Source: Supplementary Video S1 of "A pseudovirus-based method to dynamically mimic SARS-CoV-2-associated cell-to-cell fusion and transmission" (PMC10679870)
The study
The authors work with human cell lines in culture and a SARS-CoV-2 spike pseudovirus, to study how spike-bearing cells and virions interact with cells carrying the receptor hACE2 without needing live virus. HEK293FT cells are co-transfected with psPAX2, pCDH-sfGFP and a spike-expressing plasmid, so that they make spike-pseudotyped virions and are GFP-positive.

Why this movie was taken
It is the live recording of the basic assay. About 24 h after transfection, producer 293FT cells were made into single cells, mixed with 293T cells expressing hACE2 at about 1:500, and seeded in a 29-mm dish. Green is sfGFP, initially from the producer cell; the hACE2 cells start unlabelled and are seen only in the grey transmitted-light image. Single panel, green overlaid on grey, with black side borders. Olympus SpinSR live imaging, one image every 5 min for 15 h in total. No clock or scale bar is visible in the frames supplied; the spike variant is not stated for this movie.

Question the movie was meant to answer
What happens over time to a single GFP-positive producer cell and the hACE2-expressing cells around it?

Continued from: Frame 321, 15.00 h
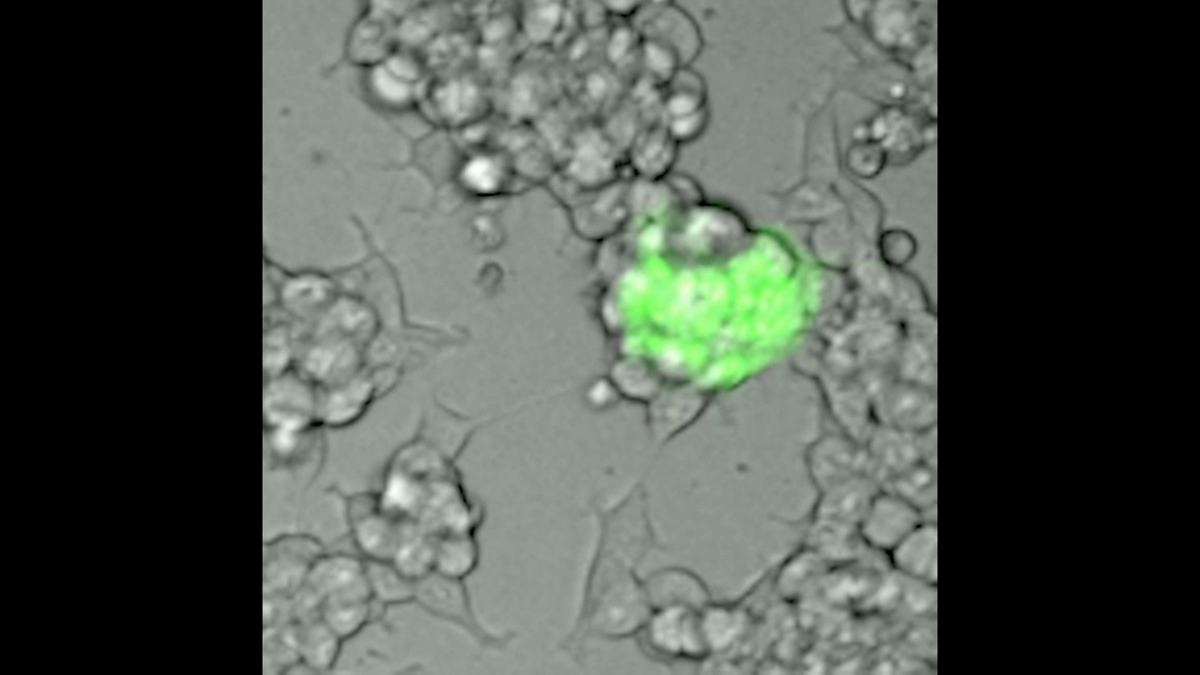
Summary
The producer 293FT cell should carry spike on its surface as well as on its virions, so touching an hACE2-bearing 293T cell can join their membranes and share sfGFP. At 0.00 h, sfGFP lies in one small cluster among round, unlabelled cells. By 0.23 h, the separate outlines beside it have become one broader body, probably the first syncytium. Further gains follow at about 0.5–0.8 and perhaps 1.4 h. From about 2 h to 3.94 h the field drifts out of focus, so fading and lost borders there say little. With focus restored, sfGFP enters neighbours before their borders fade at about 4.1–4.2, 5.0–5.3 and 5.7–6.1 h, and fills a wedged upper cell slowly from 6.9 h.

The labelled area about doubles between 4.2 and 9.1 h, partly by spreading, then changes little. Labelled cytoplasm wraps flat neighbours by 10–11 h, then withdraws by 12.84 h. The syncytium adheres to the dish, moves toward the right-hand cells from about 13.1 h, and rounds up partly by 15.00 h. Meanwhile the unlabelled cells clump, spread and probably divide. Most never gain sfGFP, and several exclude it through hours of contact.

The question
The movie partly answers it. The GFP-positive producer probably fuses with neighbours in contact with it, forming one sfGFP-filled, multicellular mass that persists to 15.00 h. The best evidence is the early loss of outlines (0.00–0.23 h), the sequential entry and border loss (3.98–4.17, 4.97–5.34 and 5.7–6.1 h), and the larger labelled body from 9 to 15 h. Contact and speed favour cell–cell fusion over transduction, but 15 h may be too short to see transduction.

The number of fused cells is uncertain, because cells overlap, focus shifts and membranes and nuclei are unlabelled. Without hACE2-negative or spike-free controls, the movie cannot show that spike and hACE2 cause the fusion.

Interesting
Some neighbours resist fusion. Cells on the upper flank stay pale through hours of contact. In other cells, fusion often follows spike–ACE2 contacts within minutes but frequently takes longer [PMC8104966]. Resistant cells may have little hACE2, or the syncytium's active spike may be used up or blocked by hACE2 gained from its partners. The exclusion is fairly certain; the cause is a guess. Test by tagging hACE2, staining surface spike and adding fresh hACE2 cells late.

sfGFP stays bright as the body grows. Mean signal over the labelled area stays roughly constant while that area doubles after 4.2 h, although fusion should dilute a fixed pool. Continued expression in the syncytium is plausible, but about a sixth to two fifths of the labelled area is at the display maximum, and thickness and focus also matter. Test by quantifying summed z-stacks with and without cycloheximide.

The syncytium moves and pulls. It spreads a spiky front, draws neighbours along and then releases its lower edge. The movement is clear; coordinated actomyosin contraction is probable. Test with LifeAct imaging, traction microscopy and blebbistatin, asking whether movement brings new cells within fusion range.

